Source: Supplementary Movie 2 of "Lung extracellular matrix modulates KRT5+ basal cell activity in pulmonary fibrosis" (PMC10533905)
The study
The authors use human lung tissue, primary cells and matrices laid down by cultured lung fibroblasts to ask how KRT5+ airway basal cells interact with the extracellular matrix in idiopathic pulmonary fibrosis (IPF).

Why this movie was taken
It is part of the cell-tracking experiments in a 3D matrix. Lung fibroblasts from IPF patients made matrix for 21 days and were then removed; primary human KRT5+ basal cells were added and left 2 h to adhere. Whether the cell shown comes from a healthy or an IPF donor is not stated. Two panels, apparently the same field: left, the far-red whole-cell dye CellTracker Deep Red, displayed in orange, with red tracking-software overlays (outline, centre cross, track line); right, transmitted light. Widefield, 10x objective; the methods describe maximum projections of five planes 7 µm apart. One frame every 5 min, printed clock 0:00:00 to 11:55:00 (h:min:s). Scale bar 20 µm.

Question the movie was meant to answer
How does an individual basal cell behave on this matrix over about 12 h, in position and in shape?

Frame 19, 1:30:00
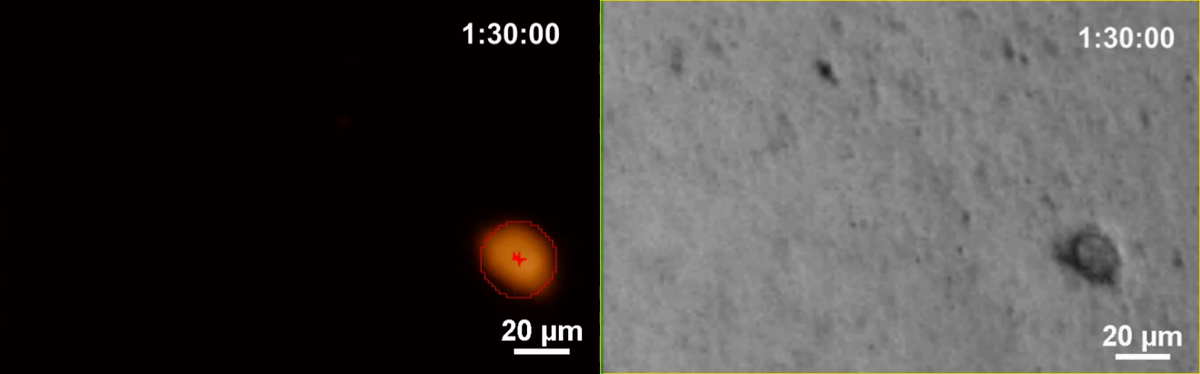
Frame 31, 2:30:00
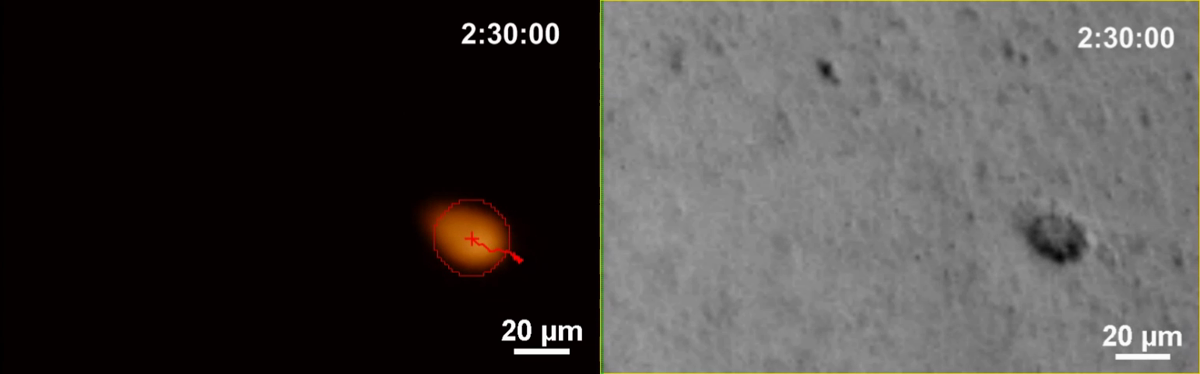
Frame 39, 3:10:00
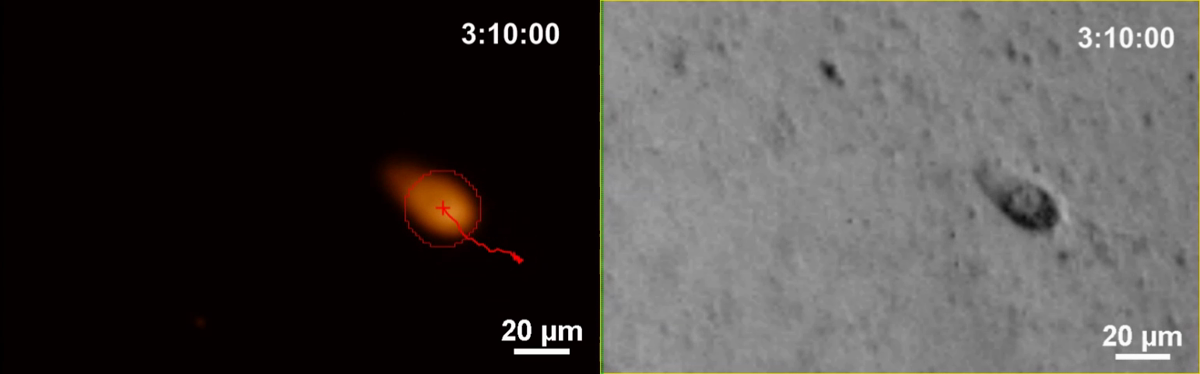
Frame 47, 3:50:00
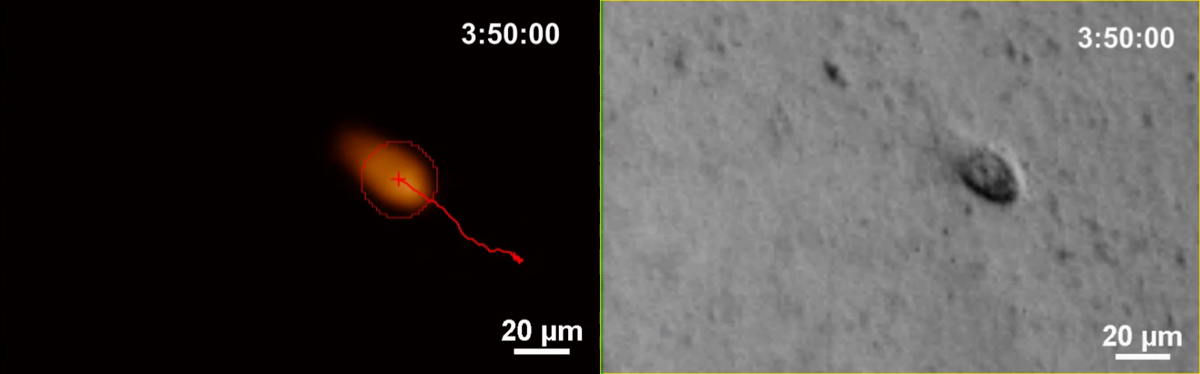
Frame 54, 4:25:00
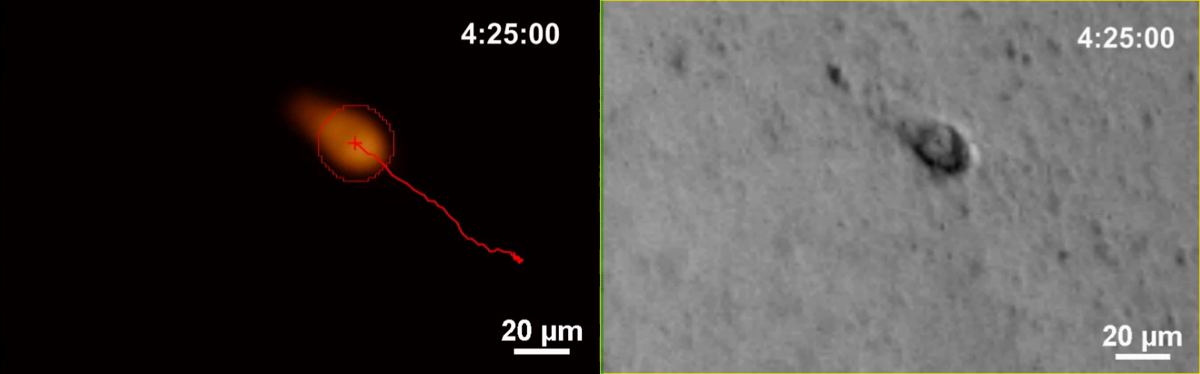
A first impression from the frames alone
Matrix strain appears tens of micrometres ahead of the cell, before visible contact, on the line the cell later follows. Seen: the mark creeps towards the cell from about 2:20-3:10 (just under 1 µm, near field jitter) and by about 2 µm at 3:50, when roughly 40 µm still separates it from the visible dye front. Intervening texture moves too, while distant marks barely move. The front then extends towards the mark. Established: fibrous matrices transmit force much further than linear elastic gels. Inference: the cell may pull on an aligned or strain-stiffened strand and then follow it, giving a feedback between pulling and direction. An unresolved long thin process could also explain the early movement.

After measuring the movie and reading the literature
Matrix shifts toward a cell before visible contact
In one movie of one human airway basal cell on fibroblast-made matrix, a dark mark and the matrix texture in front of it shifted about 2 µm towards the cell while the visible dye edge was still roughly 44-57 µm away; what moved them was not tested.

What cannot be tested comes first. The movie has no fibre image, membrane dye or force measurement, and one cell cannot show that strain steers a cell. The only heading sequence available goes against steering.

What is seen is one event in 1 of 1 cells. A human airway basal cell moves over matrix laid down by lung fibroblasts. A dark mark ahead of it shifts towards it by 1.4 µm at frames 40-45 and 2.1 µm at frames 46-49, against a median of 0.2-0.3 µm and a maximum of 0.7-0.8 µm for sixteen spots well off the line. The earliest creep, before about 2:45, is within noise. The visible dye front is then 57 to 44 µm from the mark. The panels are misregistered by up to 19 µm early on, but this matters little by then. Texture 46-60 µm from the cell centre on the same line also moves towards the cell, by 1.2, 1.7 and 2.4 µm in successive windows.

The pattern is not clean. Two patches about 25 µm off the line move 2.7-3.8 µm without pointing at the cell, and one starts before the mark. Patches nearest the front move little or away from the cell, and the mark returns only partly. Across all patches at a loose cut-off, a tenth move more than 1.8 µm at the peak.

I favour traction passed along connected matrix, at about 55%. A thin process invisible in a clipped dye image is the main rival, at about 30%: a dark process nearly reaches the mark by frames 52-58. Focus or tilt is possible too.

Steering is unlikely. The cell was already heading roughly that way before strain was detectable, kept to the line until about frame 55, then turned some 35° off it when the mark was most displaced.

In the other matrix movies, matrix ahead exceeds matrix beside the cell in 6 of 9 and 44 of 73 cells, with means of only 0.09 and 0.01 µm. Brief single events were not searched for and could be hidden: the main movie's own track average is at most 0.36 µm.

The source paper reports tracks and speeds; Figs 4 and 5 and the passages read show no matrix displacement. Cancer cells in collagen displace fibres up to 50 µm away, and alignment feeding persistence is also known. What remains new is one example in an airway basal cell on native lung fibroblast matrix.

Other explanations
1. A thin process already touching the mark, below dye visibility (about 30%). For: a dark narrow process almost reaches the mark by fr 52-58; the dye background is clipped at a flat 5; the paper describes filopodia in restricted cells. Against: no dye above background beyond 31 µm from the cell centre at fr 21-51, and broad texture moves with the mark. Not excluded.
2. Focus change, tilt or sheet movement, or the optical halo of the cell (about 12%). For: oppositely moving patches and reversed near-front bins. Against: gradual motion of mark and on-line texture towards the cell.
3. Field drift or jitter (<3%): removed; off-line null median 0.2-0.3 µm.
4. An unseen cell or another matrix layer pulling locally: not tested; could account for the opposite patch.
5. Pre-existing contact guidance for the heading: not tested; visible texture runs about 70°, not 35°, but is not a fibre map. It does not explain displacement.

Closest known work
Nearest opened: PMC9098560 (passages): bladder cancer cells in 3D collagen, fibre displacements to 50 µm from the cell surface, maxima 2.6-7.1 µm, including pulling towards actin-rich zones in front of the nucleus. Same range and size. Left as new: only one example in an airway basal cell on native fibroblast-laid matrix, without imaged fibres.
PMC6414652 (opened, passages): stretch and recoil of aligned synthetic fibres; same pulling along an axis, different mode and cells.
PMC8956187 (opened, passages): single cells align fibres and gain persistence, the proposed feedback in other cells; cites Doyle et al. 2021 on anterior matrix deformation and persistence.
PMC8082573 (Doyle 2021): could not be opened; by title closest of all, so novelty is held down.
PMC11717197, PMC10797481: abstracts only; force passed along matrix between or within cell groups.

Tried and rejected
Onset at 2:20 rejected: below the null maximum. Whole-field drift rejected. 'Follows the line throughout' rejected: it turns at fr 55-61. 'Strip confined to the line' weakened by two off-line patches. 'Absent from Movies 3 and 4' narrowed to 'not seen in averages', because whole-track averages dilute the event in the main movie too. First drift estimate had gaps and was redone. First run on Movies 3 and 4 ran out of memory and was repeated. The return leg in the main movie was not analysed separately.

